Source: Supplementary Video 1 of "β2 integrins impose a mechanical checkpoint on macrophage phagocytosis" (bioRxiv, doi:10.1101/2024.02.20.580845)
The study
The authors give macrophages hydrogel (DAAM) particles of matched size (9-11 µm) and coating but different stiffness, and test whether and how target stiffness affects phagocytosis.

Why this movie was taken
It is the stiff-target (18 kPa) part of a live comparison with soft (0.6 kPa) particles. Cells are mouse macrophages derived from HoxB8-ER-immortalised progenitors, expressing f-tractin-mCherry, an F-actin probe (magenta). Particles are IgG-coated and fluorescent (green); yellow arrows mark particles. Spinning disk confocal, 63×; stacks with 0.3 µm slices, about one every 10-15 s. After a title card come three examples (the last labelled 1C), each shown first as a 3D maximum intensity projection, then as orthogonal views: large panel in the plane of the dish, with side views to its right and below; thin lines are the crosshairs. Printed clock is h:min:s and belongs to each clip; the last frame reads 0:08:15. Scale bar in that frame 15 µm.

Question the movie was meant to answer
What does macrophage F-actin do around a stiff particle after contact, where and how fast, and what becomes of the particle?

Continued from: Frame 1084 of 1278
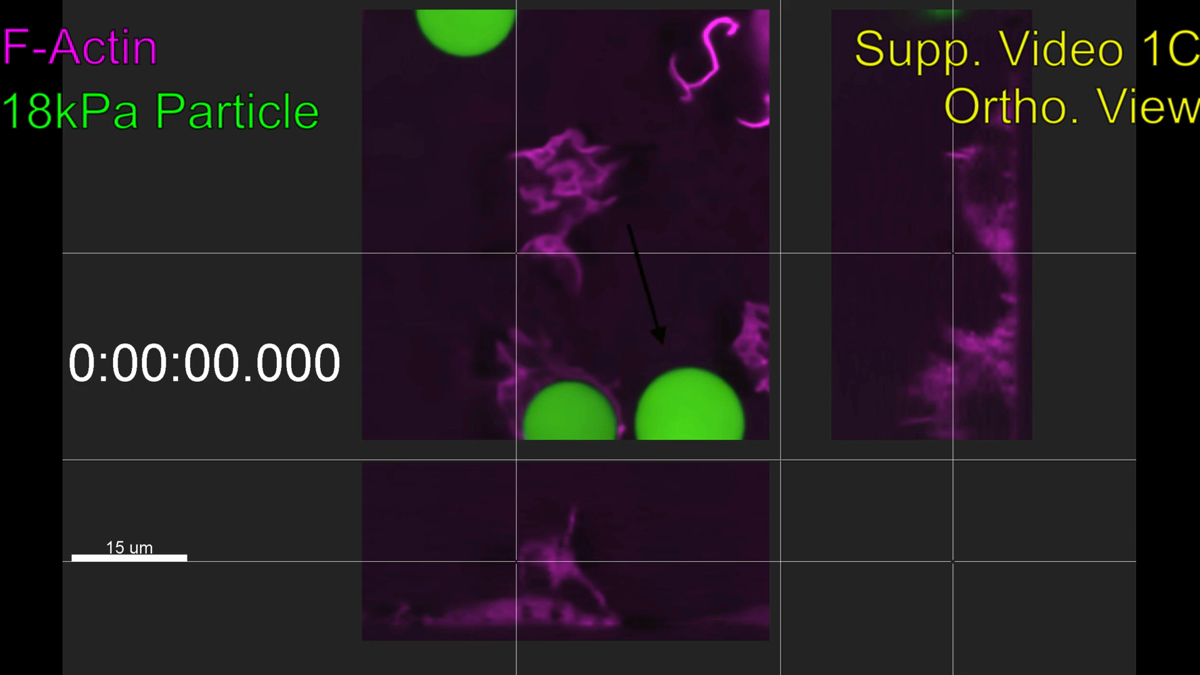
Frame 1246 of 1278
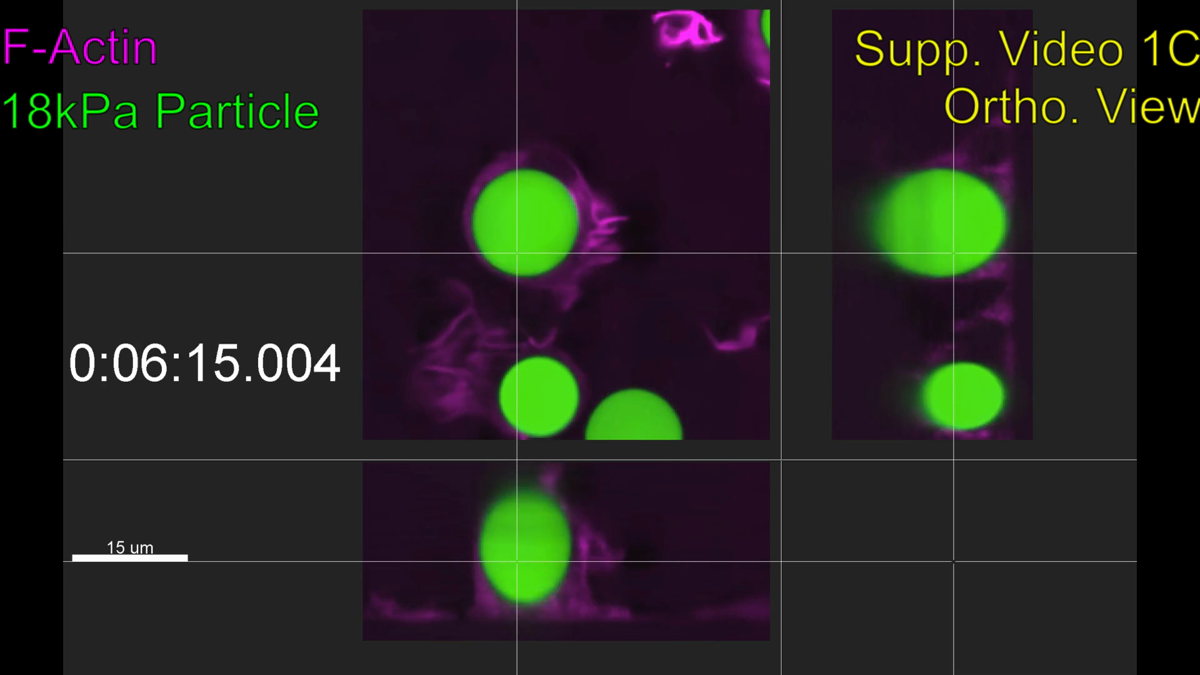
The macrophage takes the arrowed particle from loose approach to near-complete enclosure, then shoves it with actin bursts. At 0:30 the particle has travelled about a diameter (14 µm) yet has no F-actin at this level, supporting rolling or drifting before capture. By 2:00 actin lines both flanks, and by 2:30 it is brightest at the far pole while small foci flare beneath, so the cup is genuine. By 4:15 a fainter outer cortex bulges away toward the cell's interior as cytoplasm surrounds the cargo.

At 4:30 a thick F-actin crescent several micrometres tall flares on one flank, and by 5:00 the particle has moved 3-4 µm directly away from it. At 5:45 a second crescent on the opposite side accompanies about 3 µm of movement back across. This pairing suggests polymerisation pushes the cargo, although tension elsewhere could do the same. At 6:15 only faint borders and ragged outer folds remain, suggesting actin shedding, although the top still cannot prove sealing. The side view narrows because the particle shifted off the cut, not from squeezing.

The second particle keeps a faint, closely spaced actin border while its diameter falls from about 11.5 to 10.4 µm and it brightens. Others have seen hydrogel particles shrink similarly after uptake (PMC8585483), so it was probably enclosed. The late arrival remains bare where cut.

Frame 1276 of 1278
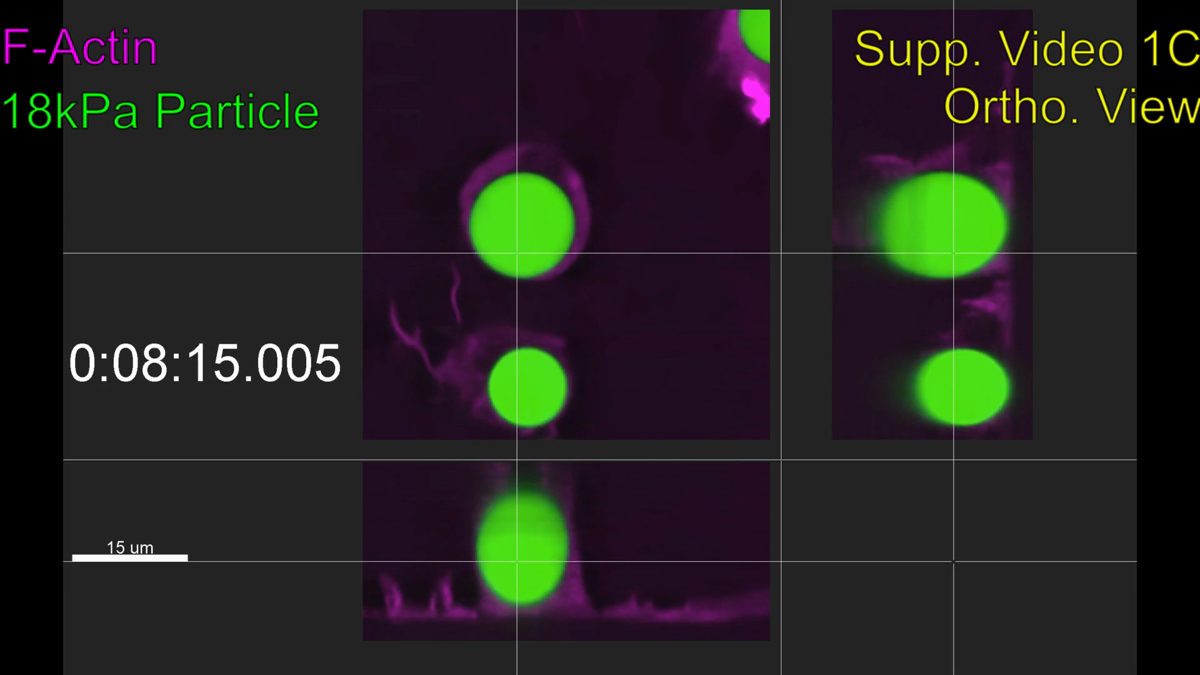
The macrophage finishes by smoothing its surface around the captured particle, with no further strong burst of F-actin at this level. Ragged folds on one flank narrow to a point at 6:30, curl into a hook by 6:45 and are gone by 7:15, probably as spare membrane retracts or is resorbed. From then on a thin, even F-actin layer encircles the particle at mid-height. On its far side the layer stands a couple of micrometres off, which suggests outer cortex over cytoplasm rather than an active cup. In side view the cell drapes from the particle to the dish like a tent, and faint sheets above it at 7:44 and 8:15 fit the tall curtain seen in the projection. They keep sealing unproven, but the particle is held and stays round. It also ends slightly smaller and brighter than at mid-clip, perhaps the start of the compression seen in its neighbour, though a small shift of the cut could contribute.

The second particle stays small and bright inside a faint, slightly separated border as nearby folds thin to strands, consistent with cargo already enclosed. The late arrival leaves the volume still bare.

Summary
Macrophages engulf IgG-coated 9-11 µm spheres by building F-actin against the target, advancing it as a rim or belt, then dismantling it behind. Fcγ receptor signalling and Arp2/3 probably drive this, as known from other work.

In the first clip, a small F-actin ring at 0:00 becomes a thick belt by 1:18, passes the equator by 2:14 and nears the top by 3:16. The covering tightens by 4:27, while F-actin patches flare until about 5:07. Meanwhile an internalised neighbour swells about 8% in diameter and dims.

In the second clip, two macrophages contest a sphere. One forms a small actin ring on it (1:15-2:15) that goes no further; the other builds a plate by 2:30, reaches the far pole by 4:00-4:15 and surrounds it by 4:30. The cargo is largely free of F-actin by 6:15.

In the third clip, a particle rolls or drifts onto a thin macrophage by 1:15, is cupped between 1:30 and 3:00, draws F-actin bursts at 4:30 and 5:45, and loses most by 6:15.

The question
The movie answers this partly. Around a stiff particle, F-actin gathers at the contact, sweeps to the far pole in roughly 1.5-3 minutes (about 5-10 µm/min), clears behind the front, flares locally and mostly fades. Frames 52-214 and 277-439 show the belt best; frames 682-847 and 1084-1246 show wrapping and clearing in section.

All three followed particles end surrounded or nearly so, still round (frames 472, 883, 1276). Faint or cropped tops leave sealing unproven. In the paper's soft-particle movies, two cups stay partial for about 10 and 35 minutes; these chosen examples agree with a stiffness effect but cannot establish it.

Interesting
1. F-actin bursts return after coverage (first clip, 3:55-5:07; third clip, 4:30 and 5:45), and in the third clip the particle moves 3-4 µm away from each crescent. Actin may push cargo inward or aid closure. Brief F-actin on hydrogel phagosomes is known (PMC8585483). I am confident of the bursts, fairly of the paired movement, not of cause. Acute Arp2/3 inhibition after coverage, with a membrane-impermeant dye to time sealing, would test this.

2. Particles change volume without losing roundness. The second particle of the third clip shrinks about 9% and brightens; one in the first clip swells and dims within about a minute, while bare particles stay constant. Shrinkage after uptake has been linked to osmotic pressure or an actin shell (PMC8585483); the swelling could be release of such compression. I am confident of the changes, unsure of the cause. Imaging pH, phagosome fluid and F-actin together, with ion-channel or myosin blockers, would separate these.

3. Two macrophages touch one particle, and the one with the established actin ring loses it (second clip, 1:15-4:30). Adhesion may give way once the rival's rim passes the equator, or the loser may have been occupied with another target. I am fairly confident of the shared contact. Differently labelled macrophages given one micropipette-held particle would test this.

